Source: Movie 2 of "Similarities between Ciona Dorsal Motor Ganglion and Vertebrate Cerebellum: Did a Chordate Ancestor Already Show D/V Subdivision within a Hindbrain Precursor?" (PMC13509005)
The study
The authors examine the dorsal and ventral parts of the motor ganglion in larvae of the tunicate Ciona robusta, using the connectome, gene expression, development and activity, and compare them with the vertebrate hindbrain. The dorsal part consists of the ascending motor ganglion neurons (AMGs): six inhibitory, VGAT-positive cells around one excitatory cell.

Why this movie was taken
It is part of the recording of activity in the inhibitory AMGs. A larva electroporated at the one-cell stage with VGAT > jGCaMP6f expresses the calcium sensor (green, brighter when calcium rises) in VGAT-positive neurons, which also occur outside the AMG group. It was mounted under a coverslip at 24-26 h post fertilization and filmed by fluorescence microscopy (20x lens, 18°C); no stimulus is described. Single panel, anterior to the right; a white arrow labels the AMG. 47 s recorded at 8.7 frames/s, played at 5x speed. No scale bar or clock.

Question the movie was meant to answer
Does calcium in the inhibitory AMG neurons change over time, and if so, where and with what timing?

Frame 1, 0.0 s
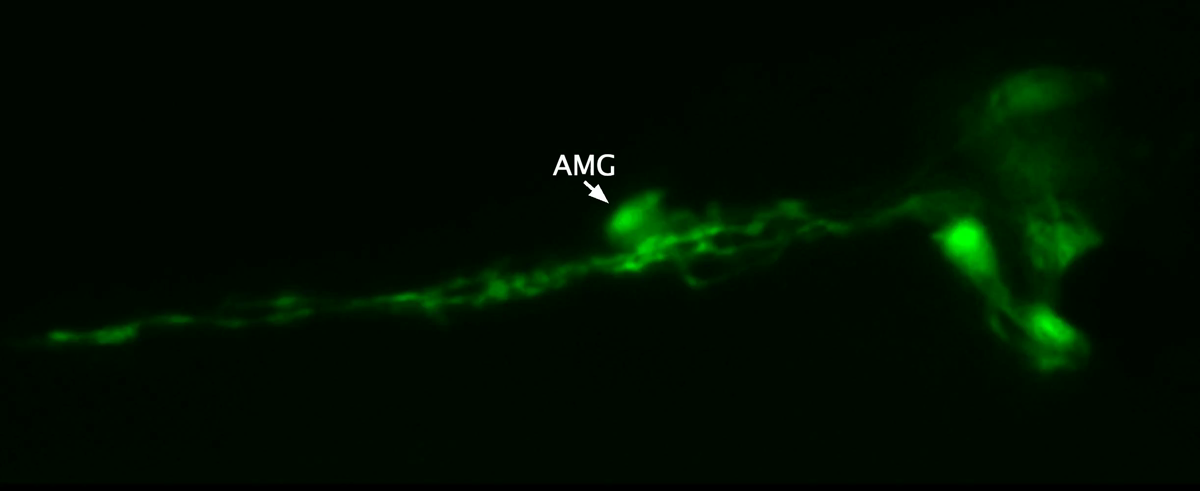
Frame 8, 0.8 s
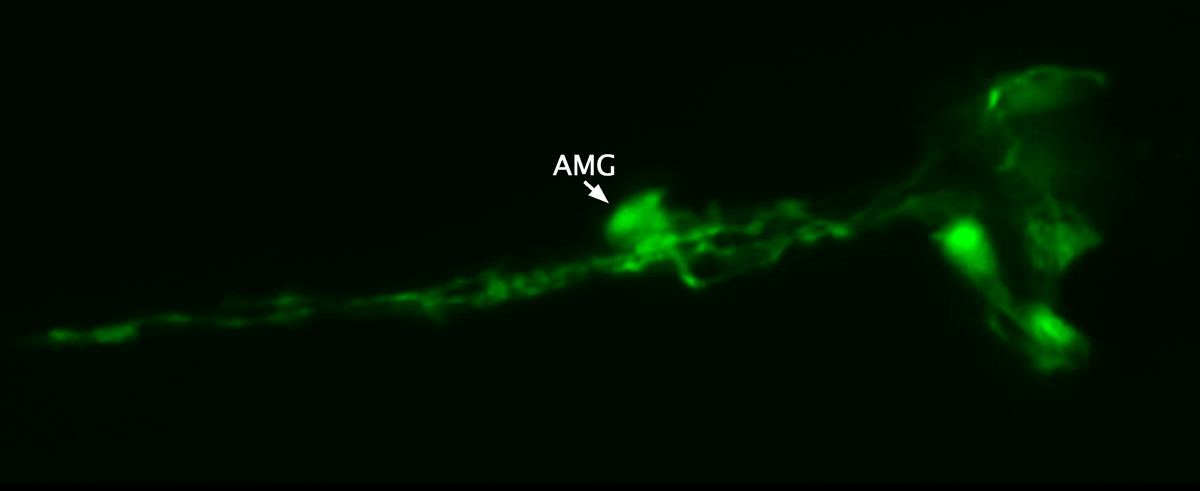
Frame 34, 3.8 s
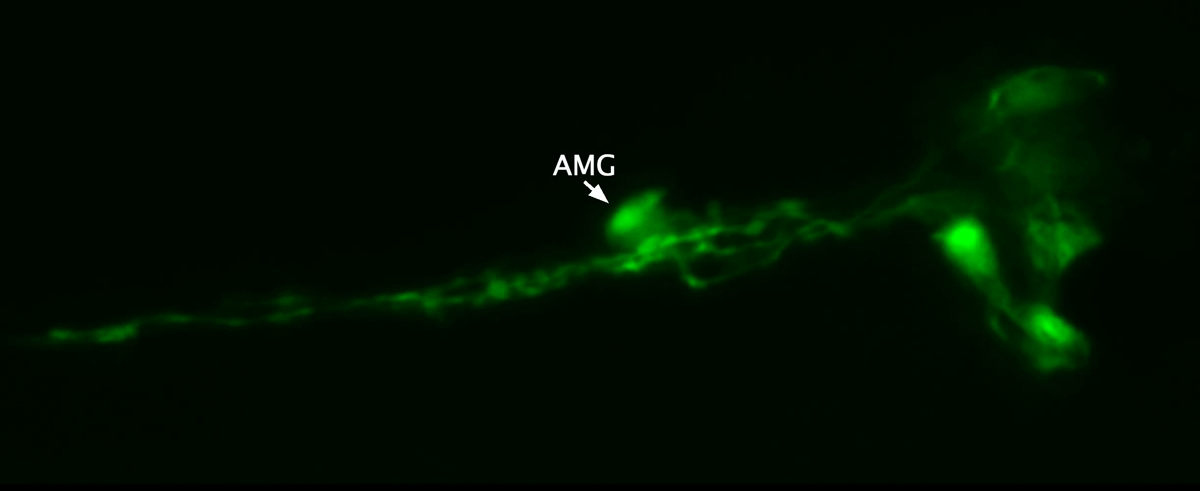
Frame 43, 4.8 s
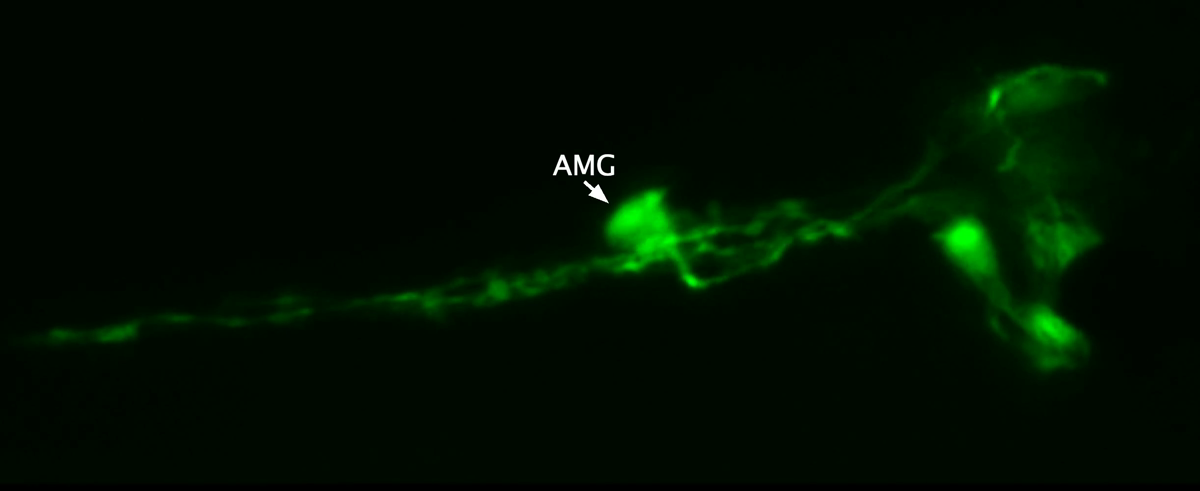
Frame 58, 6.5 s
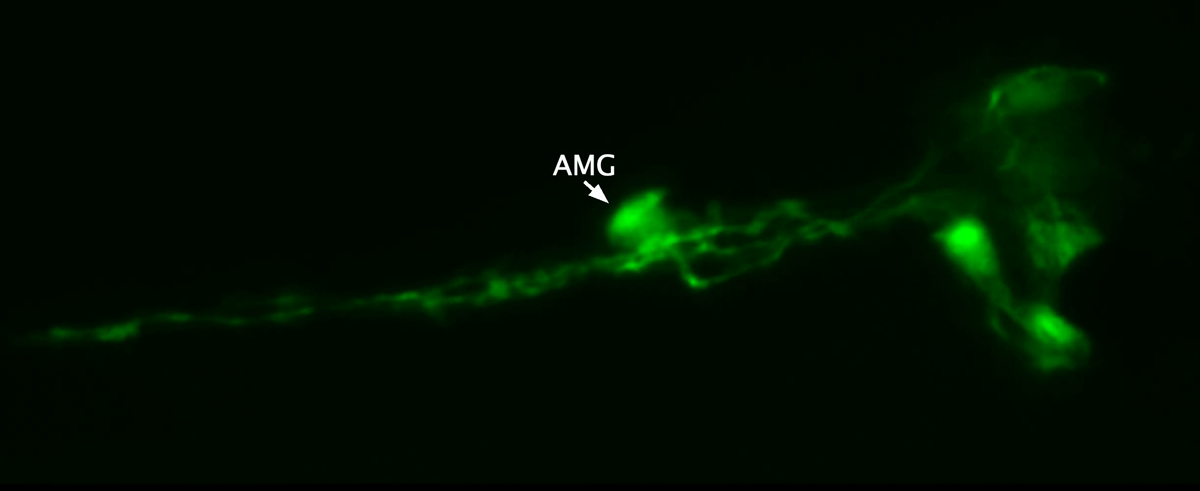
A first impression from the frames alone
A VGAT-positive AMG unit fires repeated brief bursts with no described stimulus, shared from its soma to processes in the dorsal brain. Seen: about fourteen calcium rises recruit the same set of parts each time, often within one frame (about 0.1 s). The upper strand beside the loop, the tailward neurites and two bright brain somata stay nearly level. Established: calcium diffusion is far too slow to cover this distance in 0.1 s, so the spread is electrical. Inference: one inhibitory AMG with an ascending axon sends intermittent pulses to the dorsal brain, or a tightly coupled group does. Ongoing inhibitory output from a sensory relay would mean it also sets a background tone and does more than pass on touch.

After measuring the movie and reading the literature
Inhibitory relay neuron pulses reach the dorsal brain
In one sea-squirt larva with no described stimulus, a labelled hindbrain-like relay spot made of VGAT-positive (inhibitory) neurons brightened 14 times in 47 seconds, and in all 14 events a process reaching the top of the brain brightened with it.

The AMGs relay skin touch to the brain and are mostly inhibitory. In this one larva the labelled AMG brightens 14 times in 47 s without a described stimulus. In 14 of 14 events the dim part of the soma, the loop, tract, dorsal spot, rim and descending branch rise above noise together; the thin oblique fibre does so in 13 of 14. Three brain somata, the tail and the background do so in none. In all eight sharp events examined the parts jump in the same frame, along about 546 pixels, and the AMG moves by 0.08 pixel or less. The observation is confirmed and an artefact is very unlikely.

Some measurements narrow it. At frame 251 the dome interior, upper knob and tail neurite rise while the AMG soma and spot do not, together with the largest one-frame tail shift; this is one event and its cell is unknown. The dome interior also passes threshold in 7 of 14 AMG events, perhaps by overlap. Eleven of 14 events fall in the first half (p = 0.057), so excitation light, rundown or mounting may matter, and 'spontaneous' here means only that no stimulus was described. The spot leads the soma in the first ramp.

Electrical spread along AMG axon(s) is the best account, since ascending axons are established anatomy. Whether one cell or several fire is open. At frames 12 and 43 soma and loop jump with little change in the spot. Saturating boutons explain part of this, but a saturation model fitted without these events predicts spot jumps of 15 and 32 grey levels, against 2 and 9 observed. A second cell on a similar route therefore remains possible, and I put exactly one cell at about 50%. Direction, transmitter release and effect on targets are untested. Sparse, declining events give no support for a steady inhibitory tone.

The source paper already reports the core. It describes spontaneous spiking in five larvae, infers coupling, and its Fig. 6A legend, built from this movie, names an AMG transient and an ascending axon. I could not open Fig. 6 or 6-1, so the distal arbor may be visible there. What the text read leaves out is the count for each distal part and the single frame-251 event. The other file holds the touch experiment and cannot test either. The finding is real but mostly published.

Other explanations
1. Two or more AMGs firing together (gap junctions or shared input): for - held-out misfit at 12 and 43, paper reports matched transients in two AMG ROIs of one larva; against - similar maps in 8 of 8 sharp events, residual on the same route. About 40%; not separable from one cell here.
2. Excitation light or mounting contributes to the firing: for - first ramp starts at frame 4 (0.3 s), 11 of 14 events in first half (p=0.057), pr-AMG RNs integrate photoreceptor and AMG input and their link is reciprocal; against - irregular events to 38 s; no dark control. About 25% as contributor, compatible with the main reading.
3. A brain cell whose process runs back to the AMG: for - spot leads in the frame-4 ramp (+12.7 against +0.5) and in the frame-98 blip, dome interior passes threshold in 7 of 14 events; against - dim soma 14 of 14, dome interior misses 7, and dome alone fires at 251. About 8%.
4. Motion, focus or illumination: controls 0 of 14, AMG shift 0.08 px or less. Below 2%.
5. Slow calcium wave or diffusion: excluded by one-frame jumps, 8 of 8. Below 2%.

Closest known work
Nearest: PMC13509005 (opened), the source: same movie, spontaneous AMG transients plus an ascending axon. Left as new, in the text read only: part-by-part counts along the distal arbor, and the frame-251 event.
PMC5140270 (opened, passages): connectome; AMGs reciprocally connected with pr-AMG relay neurons. Anatomy, no activity.
PMC7596717 (opened, passages): periodic, and tail-movement-related, calcium transients in gnrh2 cells of the Ciona motor ganglion and nerve cord; different cell type.
PMC6499539 (opened, passages): VGAT in eminens, GABAergic pr-AMG RNs, disinhibitory circuit; no AMG calcium in the passages read.
PMC9880257: search opening only; motor neurons.
Chung et al. 2023, cited by the source for rhythmic Ciona neurons: not found, not read.

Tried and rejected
Whole-field brightness or motion (controls 0 of 14; shifts 0.08 px or less). Clipping as the cause of level brain somata. Direction of spread: no lag at one frame. NMF: first part is the AMG-to-dome path, the rest mixes drift and slow change; a bright-soma plateau after frame 43 was not pursued (clipping, drift). Bouton saturation as a full account of frames 12 and 43: failed on held-out events. Repeat in the other file: not testable.

